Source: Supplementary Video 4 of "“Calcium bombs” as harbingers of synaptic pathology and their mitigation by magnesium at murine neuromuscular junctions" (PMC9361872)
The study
The authors isolate mouse nerve-muscle preparations, inhibit acetylcholinesterase with the organophosphorus compound omethoate, stimulate the nerve, and test what this does to muscle force, calcium and the nerve-muscle synapses.

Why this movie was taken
It is part of the calcium imaging. It shows a cluster of fibres in an isolated flexor digitorum brevis (foot) muscle from an adult mouse (strain not stated for this movie), loaded with the calcium indicator Fluo-4 (green, brighter when calcium rises). The muscle had about 1 h in 150 µM omethoate plus 0.5 µM µ-conotoxin GIIIB, which blocks muscle action potentials. The tibial nerve is stimulated once at 20 Hz for 0.5 s; the frame at which this starts is not given. Single view, widefield camera, up to 100 frames per second in the study; this movie's rate and scale are not stated. Some captions cite video numbers that seem shifted by one, so this could instead be a related recording with 2 s stimulation.

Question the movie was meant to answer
Does fibre calcium change around a brief nerve stimulation, and if so when, where and for how long?

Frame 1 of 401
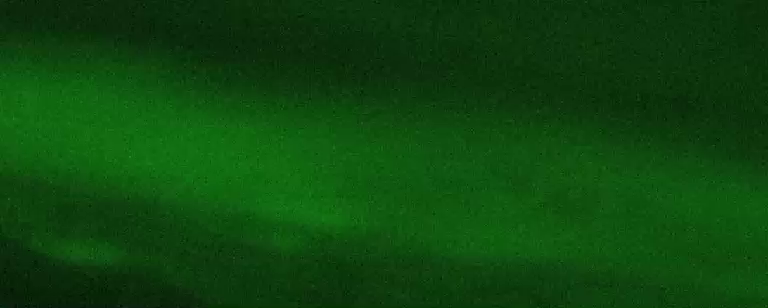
These are flexor digitorum brevis muscle fibres lying side by side, each normally driven by one motor axon ending on a small endplate. There, released acetylcholine opens nicotinic receptors, and acetylcholinesterase destroys the transmitter within milliseconds. The resulting depolarisation normally fires sodium-channel action potentials that spread along the fibre and into the T-tubules, where voltage sensors open ryanodine receptors and the sarcoplasmic reticulum releases calcium along the whole fibre.

Here µ-conotoxin blocks the muscle sodium channel, so nerve stimulation should still release transmitter but not fire the fibre. Omethoate should let acetylcholine linger and keep receptors open. The test is whether this prolonged endplate current, partly carried by calcium, raises fibre calcium locally, and whether the rise outlasts the nerve train.

The fibres now look quiet: Fluo-4 is low and mostly diffuse along their length. One fibre segment is brighter than its neighbours, and two small brighter patches stand out, one at the edge of that bright fibre and an elongated one on the fibre below. Dye loading, focus or higher resting calcium could explain each; a single-wavelength dye in widefield cannot separate these. This is probably the pre-stimulus baseline, though one frame cannot prove it, and endplate positions are not yet identifiable.

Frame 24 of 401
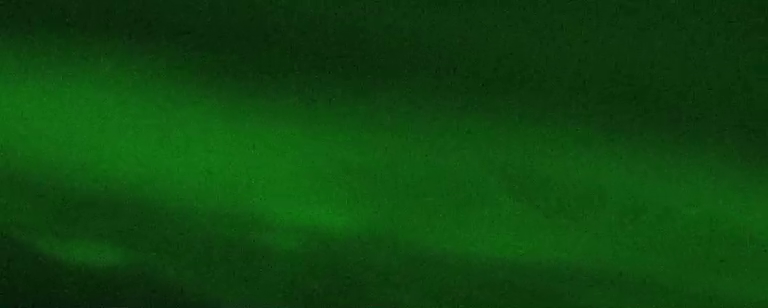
The fibres stay at rest over this interval: Fluo-4 remains steady along each one, with no local flash, spreading wave or twitch, so no nerve-evoked calcium response is visible yet. With acetylcholinesterase inhibited, spontaneously released quanta of acetylcholine should still be opening some receptors. Any calcium they admit is evidently too little, or too well buffered and pumped away, to show at this resolution. A steady signal does not rule out resting calcium that had already risen during the hour in omethoate.

The two small brighter patches, at the edge of the bright fibre and on the fibre below, hold steady, so they are not transients. They could be endplate regions, nuclei or small dye-loaded cells on the fibre surface; only a response to stimulation would favour endplates.

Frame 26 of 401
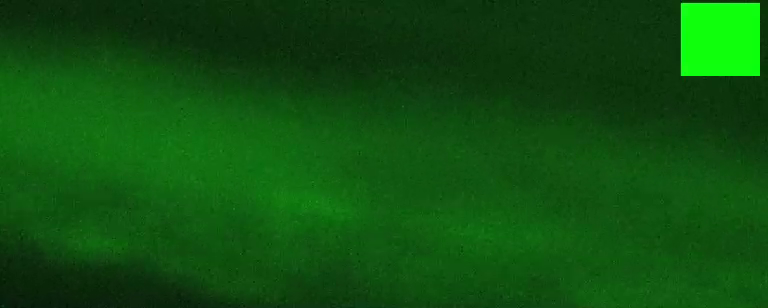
The nerve train has probably just begun, and the muscle answers almost at once. A marker, presumably for the stimulus, appears at frame 25 while the fibres are still unchanged. By frame 26, Fluo-4 has risen along much of the previously dim lower fibre, erasing its dark border with the bright fibre. The patch at the bright fibre's edge is brighter, and a second diffuse patch has appeared farther along.

The tissue also shifts slightly toward the upper fibres, suggesting contraction, so movement into focus could contribute to the brightening. Still, the broad rise in the lower fibre probably includes real calcium release.

Its extent argues against calcium entry confined to one endplate. Either some sodium channels escaped µ-conotoxin and fired the fibre, or endplate depolarisation spread passively far enough along these short fibres to activate T-tubule voltage sensors. The patches are now candidate endplates, but their persistence after the train must decide.

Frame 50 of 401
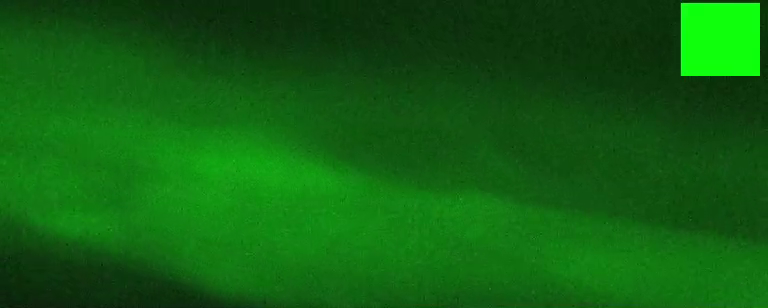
The responding fibre keeps accumulating calcium while the presumed stimulus marker stays on. After its abrupt first step at frame 26, Fluo-4 climbs more slowly along the visible length, with a second small step at about frames 40 to 42, until the fibre outshines the neighbour that was brighter at rest. That neighbour rises much less, so the response is fibre-specific, as expected if each fibre depends on its own endplate and motor axon.

The rise is strongest in a broadening zone on the border between the two fibres, around the patch seen at rest, so either fibre could own it. It could be an endplate region, where lingering acetylcholine would prolong calcium entry and depolarisation, although the tissue is still shifting toward the upper fibre, most of all while the marker is on, so focus or overlap may contribute.

The first step supplied about a third of the lower fibre's gain. An abrupt start followed by a ramp suggests one large early release, from a fibre action potential that escaped block or a large first endplate potential, and then release that outpaces SERCA uptake and buffering as depolarisation summates. The second step could be another discharge or a small contraction. These frames cannot separate them.

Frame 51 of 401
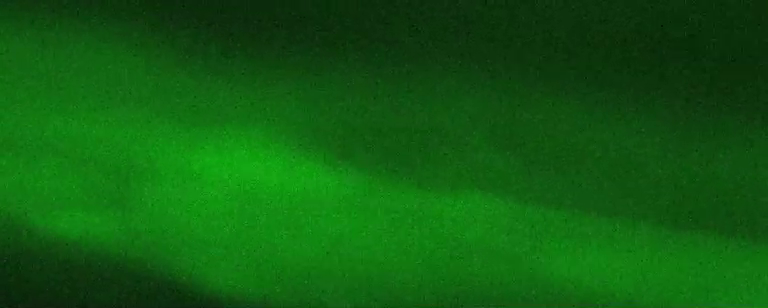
The nerve train has probably just ended, and the responding fibre still holds its calcium. The presumed stimulus marker goes off between these frames, while Fluo-4 stays high and nearly level along the lower fibre. The broad zone on the fibre border still gains 1 to 2%, more than flicker, so calcium supply there has not stopped.

The marker stayed on for 26 frames. In a companion recording of two endplates given a 0.5 s train, calcium away from the endplates also rose for about 26 frames before it began to fall, whereas recordings with 2 s trains carry a stimulus ripple for about 200 frames. This is therefore most probably the 0.5 s train, at about 20 ms per frame. One frame is too short to show persistence: SERCA, calcium buffers and Fluo-4 unbinding would all delay the fall even if release stopped at once.

From here, further transmitter release would need spontaneous quanta or a nerve that fires on its own. A prompt, uniform decline would suggest that calcium release depended on the train. A lasting signal confined to the bright zone would favour an endplate where undegraded acetylcholine keeps receptors open.

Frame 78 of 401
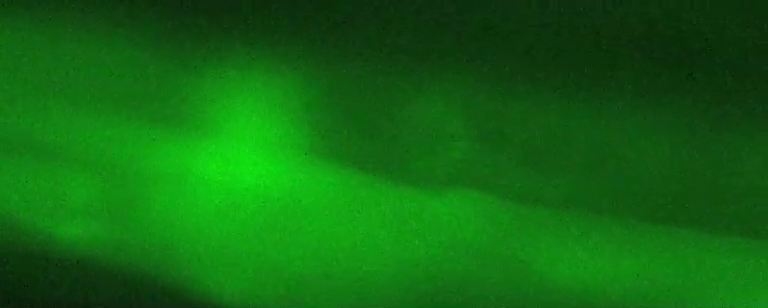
The muscle keeps raising calcium after the train has apparently ended, now mainly at one focal site. Fluo-4 in the bright zone climbs without a break across the marker's end, at about its pace during the train, and on through frame 78, roughly another train's length. The rest of the responding fibre nearly levels off. Slow dye unbinding could delay a fall but not produce this rise, so calcium is still being supplied. Fibre borders barely move, making a focus shift a weaker explanation.

This favours an endplate where undegraded acetylcholine keeps receptors open, admitting calcium and perhaps sustaining local release from the sarcoplasmic reticulum. The dye cannot separate these sources. In this same muscle, a different acetylcholinesterase inhibitor also prolonged calcium signals at endplates, and no signal appeared there under µ-conotoxin alone (PMC9826304).

The zone expands into the neighbouring fibre's territory, fastest just after the marker goes off, so it may be that fibre's endplate, or overlapping ones. A fainter patch now emerges farther along the dim fibre, possibly another, later-responding endplate.

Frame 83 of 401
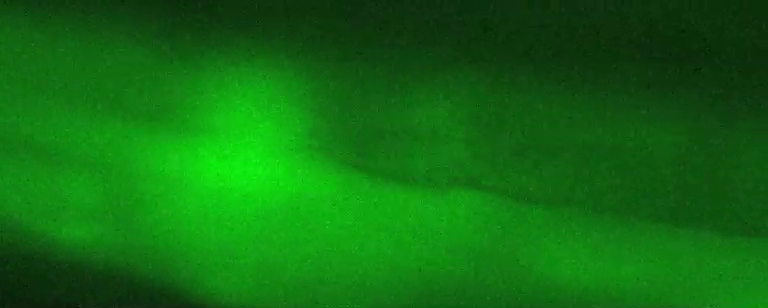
The muscle is still supplying calcium at the focal site, about 32 frames after the presumed end of the train. Fluo-4 there creeps higher and broader through frame 83, while the rest of the responding fibre stays high with little clear change. Local calcium supply therefore still matches or exceeds SERCA uptake and diffusion out of the zone, as expected if uncleared acetylcholine keeps endplate receptors open.

In the last frame or two, the stretch of the dim fibre between the focus and the fainter patch also brightens, by about 5% in frame 83, many times its earlier pace. The far ends of that fibre do not yet follow. This could be a new, still local release in the upper fibre, spreading from the focus or starting beside it.

The border between the two fibres also shifts slightly by frames 82 to 83, with a thin dark line becoming clearer beside the bright zone, perhaps because the raised calcium is activating myofilaments locally. Such movement makes this newest gain less secure, but it hardly explains the sustained climb across and after the train. No recovery phase has begun.

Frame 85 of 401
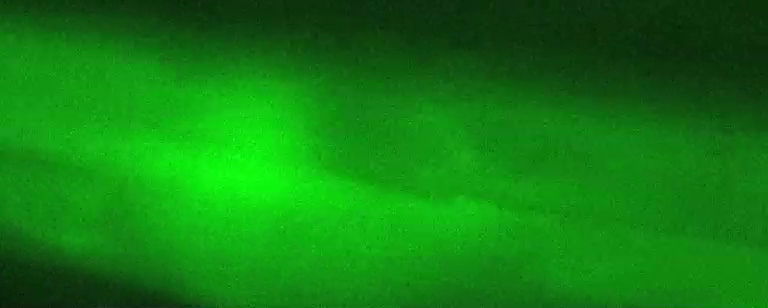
The upper fibre, dim until now, suddenly raises calcium along its whole visible length, some 33 frames (about 0.65 s) after the train's presumed end. The small local gain of frame 83 becomes a rise on both sides of the focal zone in frame 84 and further in frame 85, nearly erasing the fibre's contrast with the lower fibre, which changes much less. The border also shifts, so the fibres are probably contracting. Movement may alter focus, but hardly explains such a broad, fibre-selective rise.

Calcium diffusing from the focus could not cover this distance in two frames, so the trigger is probably electrical: depolarisation reaching T-tubule voltage sensors and releasing sarcoplasmic reticulum calcium. Lingering acetylcholine may have pushed this fibre past threshold, through sodium channels that escaped µ-conotoxin or by passive spread, which is effective here because these fibres are under 1 mm long and nearly isopotential for synaptic potentials (PMC9826304). A late nerve discharge is also possible, as is a giant spontaneous quantal event, which acetylcholinesterase inhibition makes commoner (PMC9826304). The focal zone remains brightest, consistent with an endplate still supplying calcium beneath this new global rise.

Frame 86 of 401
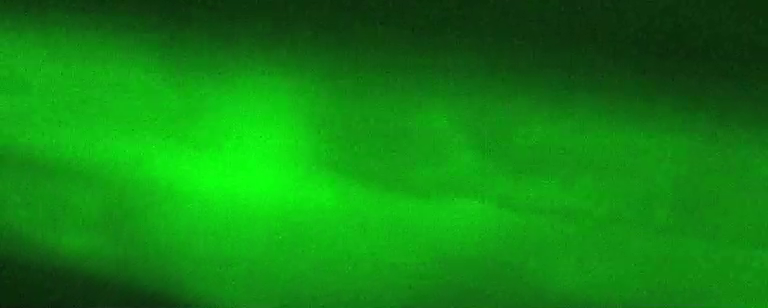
The upper fibre is still releasing calcium, now into a third consecutive frame. Fluo-4 rises again along it, most clearly on one side of the focal zone and less on the other, while the lower fibre hardly changes away from the focus. A single action potential would normally release most of its calcium within a few milliseconds. At roughly 20 ms per frame, a climb this long fits repeated firing or maintained depolarisation better, with lingering acetylcholine as the likely drive, although dye kinetics could stretch it slightly.

Across frames 84 to 86 the fibre does not rise all at once: the stretch around the focal zone reaches half its gain about half a frame, or 10 ms, before either end. That order suggests activity that started near the presumed endplate and spread both ways, far too fast for diffusing calcium. It remains tentative, because the lag is shorter than one frame.

The fibre border and the outline of the lower fibre shift again, so the myofilaments are probably responding to the released calcium, and movement or focus may explain part of the unevenness. The focal zone also brightens within the upper fibre, strengthening the case that at least part of this endplate belongs to it.

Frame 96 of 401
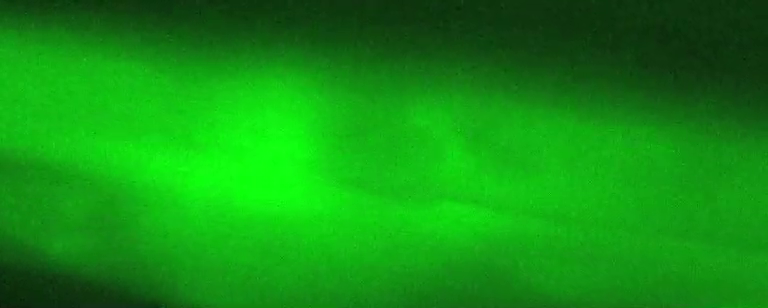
The upper fibre keeps accumulating calcium over these ten frames, but more slowly than in its sudden rise at frames 84 to 86. Fluo-4 climbs most in a broad stretch from the margin of the focus through the oblique streak and beyond, and about half as much or less toward the fibre's two ends. Continued sarcoplasmic reticulum release under maintained or repeated depolarisation would explain this, with release still exceeding SERCA uptake; one brief discharge would by now probably be decaying. The strong gain in the middle suggests that release, or its drive, is greater there.

The focal zone also grows brighter and wider within the upper fibre, so calcium supply near the putative endplate has not stopped. Its core has reached display saturation, so its true rise is underestimated.

The fainter patch, now an oblique streak across the upper fibre, brightens with the stretch around it and gains no contrast of its own. The streak alone may therefore be a surface fold or overlying structure, while the broad rise around it leaves a second centre of calcium supply possible. The border's bend also shifts, consistent with slow contraction, so focus may contribute to local gains.

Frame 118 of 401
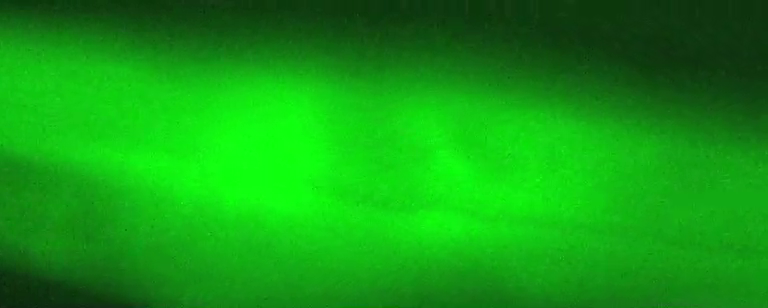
The upper fibre is still gaining calcium, some 67 frames after the presumed end of the train, through a slow, steady climb rather than another sudden step. Fluo-4 now rises most in a broad stretch around and beyond the oblique streak, while the segment between it and the focal zone stays dimmer. Calcium simply diffusing from the focus should fill that gap first, so continued sarcoplasmic reticulum release along the fibre is more likely, probably driven by persistent depolarisation. A second endplate remains possible, but the broad rise has no sharp centre.

The focal zone widens within the upper fibre, consistent with lingering acetylcholine still supplying the putative endplate, though its flat, saturated core hides further change. The lower fibre behaves differently: away from the focus it stops gaining, peaks near frame 109 and slips by about 3% by frame 118. SERCA uptake has probably begun to win in the fibre that responded first, while release still wins in the upper one.

The bend in the fibre border flattens gradually, suggesting slow contraction; local thickening or refocusing could exaggerate the new bright stretch.

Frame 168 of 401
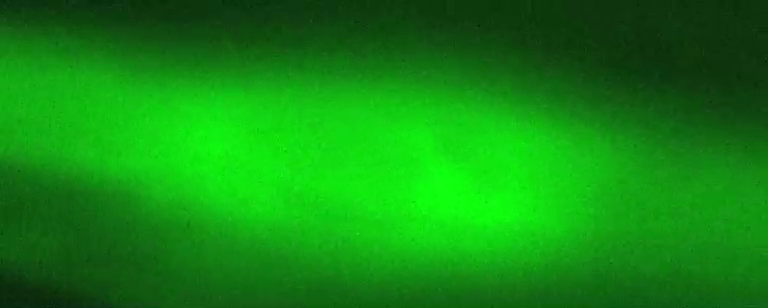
The muscle is now clearing calcium, but unevenly. Fluo-4 falls toward both visible ends of the upper fibre from about frame 120, and the lower fibre, already past its peak, drops faster, so SERCA uptake and buffering now probably exceed release there. The original focus also fades, losing its saturated core between about frames 126 and 155. This suggests weaker calcium supply as acetylcholine diffuses away or receptors desensitise, with some calcium perhaps spreading into the gap beside it, which brightens until about frame 150.

Meanwhile the region around the oblique streak rises until about frames 140 to 150 and then stays high, becoming the brightest site; its core reaches display saturation, so its exact peak is hidden. Its gain while its surroundings decline favours a second centre of supply. That could be another endplate, perhaps on an overlapping fibre since each fibre normally has one, or local contracture or sustained store release within the upper fibre. In another recording from this study, a single fibre under the same drugs also formed a second persistent bright region, whose cause the authors call unclear.

The fibre border blurs and the outline shifts, so movement and defocus may exaggerate both the fading and the apparent transfer between sites.

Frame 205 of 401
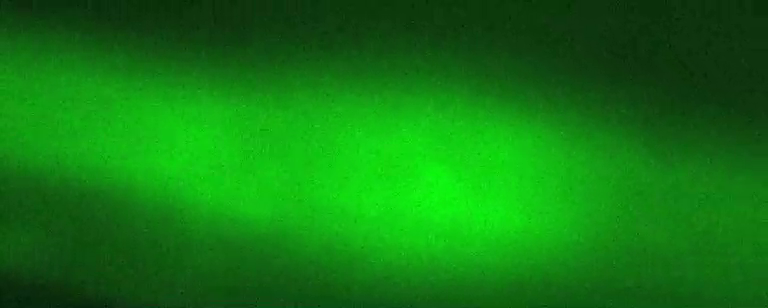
The muscle is now in a general but slow recovery, with SERCA uptake and calcium buffering outpacing release almost everywhere. Fluo-4 declines smoothly through frame 205 at the far ends of the upper fibre, in the lower fibre and at the original focus, which loses most of its contrast with its surroundings. The original focus falls together with the upper fibre, while the lower fibre recovers ahead of both, which favours an endplate belonging mainly to the upper fibre. The gap between the two sites now dims too, so any calcium spreading into it no longer keeps pace with removal.

The later site by the oblique streak also fades and its brightest part contracts to a smaller core, yet it remains the brightest region about 154 frames after the presumed end of the train. This residual supply fits acetylcholine slowly leaving a later-activated endplate, or receptors desensitising, though local store release or slower uptake remains possible.

Both bright sites still drift slightly along the fibres in the direction they have moved since the fibre-wide rise, so the muscle has probably not begun to relax lengthwise although its calcium is falling. Defocus or bleaching may add to the dimming, but uniform bleaching would not explain the uneven loss.

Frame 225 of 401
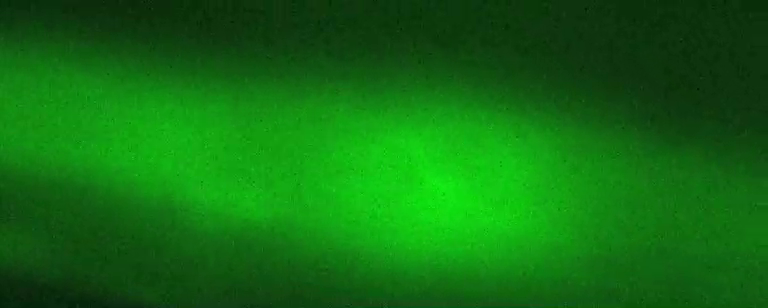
Calcium clearance continues without interruption, and the surviving signal is narrowing to the later site. Fluo-4 falls gradually in the original focus and in the gap between the sites, so the old focus now barely stands out from its own fibre, while the far ends dim more modestly. No new flash or stepwise release interrupts the decline, which suggests the electrical drive behind the fibre-wide rise has ended and SERCA is now ahead of release.

The later site also dims, but less than the gap, so it stands out more sharply, with the oblique streak again visible in its core. It holds its position, making defocus a weaker explanation. About 174 frames after the presumed end of the train, this fits an endplate where lingering acetylcholine still admits some calcium. It does not prove continuing entry: buffered calcium diffuses slowly, so a local excess could persist without new supply, and the streak could be a dye-rich structure.

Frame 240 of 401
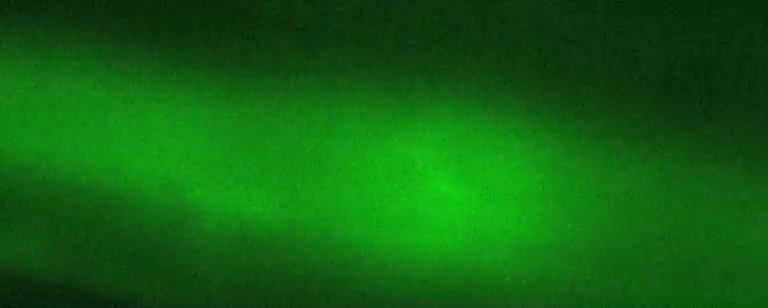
The later site is now losing its calcium excess over the rest of the fibre, so its local supply is probably failing too. Fluo-4 there falls steadily from frame 225 to 240, about twice as fast as in the frames just before, with no flicker of renewed release. The gap beside it falls by a similar amount, so site and gap now share the largest loss in the field, while the old focus and the fibre's ends dim more gently. That pattern is expected if SERCA is clearing a shared residue while the local excess also spreads into cytoplasm with less calcium. Declining acetylcholine or receptor desensitisation would explain the weakening source.

As the surrounding glow fades, the oblique streak keeps its place and shape. This suggests a fixed structure, either endplate-associated or simply dye-rich, rather than a moving pool of calcium. The fibres barely shift, so defocus explains little, though bleaching may contribute. Calcium is still uneven about 189 frames after the presumed end of the train, nearly 4 s after a 0.5 s train.

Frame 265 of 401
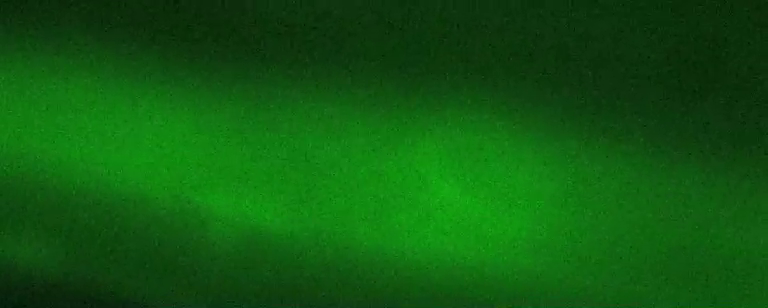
The later site has lost most of its local calcium excess, so the fibres are approaching a shared, lower level as SERCA and diffusion remove what remains. Its broad Fluo-4 glow fades smoothly through frame 265, again faster than the rest of the upper fibre, leaving a weak rise around the oblique streak. No renewed flash or step interrupts the decline, so there is no sign of another discharge.

With acetylcholinesterase working, this same muscle relaxes promptly after a tetanus (PMC9826304). Here, about 214 frames after the presumed train end (roughly 4 s), the signal is still settling. That probably reflects a waning source, with acetylcholine leaving or receptors desensitising, although impaired uptake could also slow the decline.

The streak and the patch along the lower fibre border survive as the glow recedes and slide back slightly together along the fibres, against their earlier drift. They are therefore probably structures carried by a muscle that has started to relax, and their remaining brightness need not mean continuing calcium entry.

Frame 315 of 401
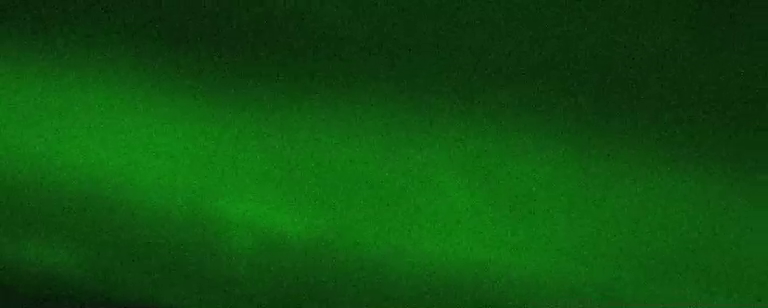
The later site has now lost nearly all its local calcium excess, so whatever supplied it has probably stopped or fallen below what SERCA and diffusion remove. Its Fluo-4 glow fades fastest up to about frame 290, then more slowly, until by frame 315 it barely differs from the surrounding fibre. The slowing fits a shrinking excess over the cytoplasm around it, with no renewed release, about 264 frames after the presumed train end (roughly 5 s).

The oblique streak becomes hard to see, but it dims roughly in proportion to the fibre around it, staying about 5% brighter. Any structure filled with, or lying over, the same dye would do this, so its fading does not mark it as an endplate. The patch along the lower border dims much less and now stands out; as it was visible before stimulation, dye loading or structure probably explains much of it. Both slide back along the fibres over this interval, which suggests that the muscle is relaxing as its calcium falls. The remaining fibre-wide signal falls only gently, and bleaching may contribute.

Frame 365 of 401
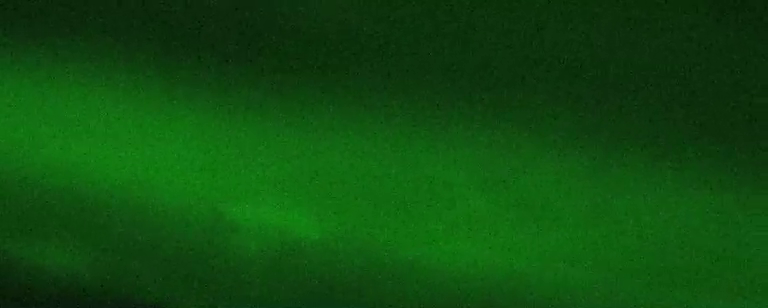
The fibres are in the slow tail of recovery, with SERCA and buffering drawing down a small remaining calcium load and no sign of renewed release. Fluo-4 dims only slightly through frame 365, most noticeably around the later site and toward the upper fibre's outer margin. The later site no longer stands out as a calcium focus, so any acetylcholine-driven entry there is now too small to detect, about 314 frames after the presumed train end (roughly 6 s). With so shallow a decline, residual clearance cannot be separated from bleaching.

The patch on the lower border keeps its brightness and drifts slightly along the fibre, which suggests the muscle is still relaxing mechanically. The oblique streak is briefly clearer around frames 326 to 336 without a surrounding calcium rise, as a fixed structure passing through focus would be.

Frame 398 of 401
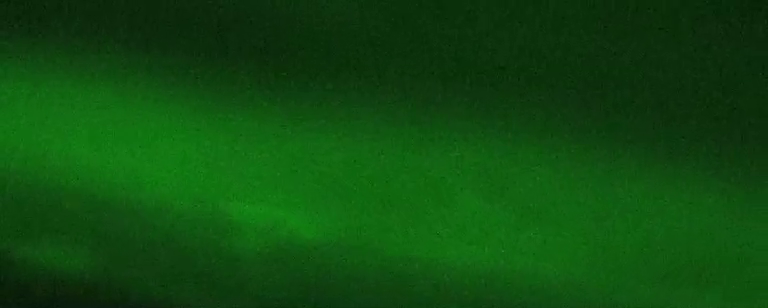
The fibres have almost settled: Fluo-4 dims only slightly more through frame 398, mainly in the upper fibre around the former later site, with no new flash, step or focal rise. SERCA and buffering are probably removing the last of the extra calcium, though bleaching could produce so shallow a fall. The patch on the lower border and the small one on the lower fibre keep their contrast and hardly move, so the slide back along the fibres has also stopped.

About 347 frames after the presumed train end (nearly 7 s), the movie gives a clear sequence: a rise during stimulation, focal growth that continues after it, a delayed fibre-wide rise, and recovery over seconds. Lingering acetylcholine at endplates is the likely driver, but without an endplate label or an untreated muscle here, the movie alone cannot prove it.

Recovery is not complete. Fluo-4 remains about 5 to 15% above its starting level at most sites, although the dark background is slightly dimmer than at the start, and the fibres rest a little displaced from their first position. A small calcium residue is likely, but the displacement could contribute.

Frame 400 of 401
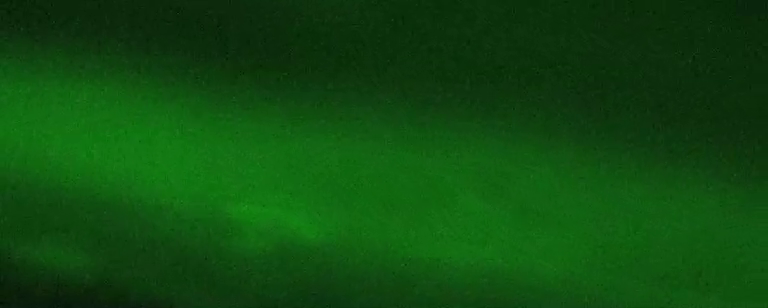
The fibres stay in the late recovery state through frame 400: Fluo-4 shows no flash, focal rise or fibre-wide step, and the patch on the lower border holds its place. Calcium removal and any remaining leak or entry are therefore close to balance on this timescale.

The marker reappears for frame 399 alone, and the muscle does not visibly answer by frame 400, whereas Fluo-4 had risen within one frame of the marker's first appearance. Since the nerve was reportedly stimulated only once, this is probably an annotation left at the end of the recording. If it were a real pulse, desensitised receptors or a response too small to see could explain the silence, but one following frame is too short to test that.

A stray marker is a reason for some caution about its earlier off-time. The train length does not rest on it alone, since a companion 0.5 s recording responded for the same number of frames. The sequence itself, a rise, delayed spread and slow recovery, does not depend on it.

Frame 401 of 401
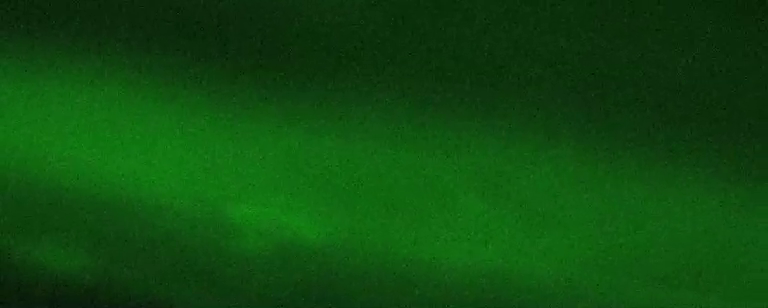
The fibres do not visibly change in this last frame. Fluo-4 keeps the same even, low level along the upper fibre, with no focal rise at either former site, and the slight differences along its outer margin are no larger than frame-to-frame flicker. The muscle has therefore still not answered two frames after the marker's brief return, whereas its first appearance was followed by a rise within one frame. This modestly favours a stray annotation over a second nerve pulse, although the slow, focal phase of the response took many frames to build and could not be excluded so soon.

The recording thus ends with calcium removal close to balancing any remaining leak or entry. The patch on the lower border persists in this quiet state, as it did before stimulation, so its brightness probably reflects dye or structure rather than an endplate still admitting calcium.

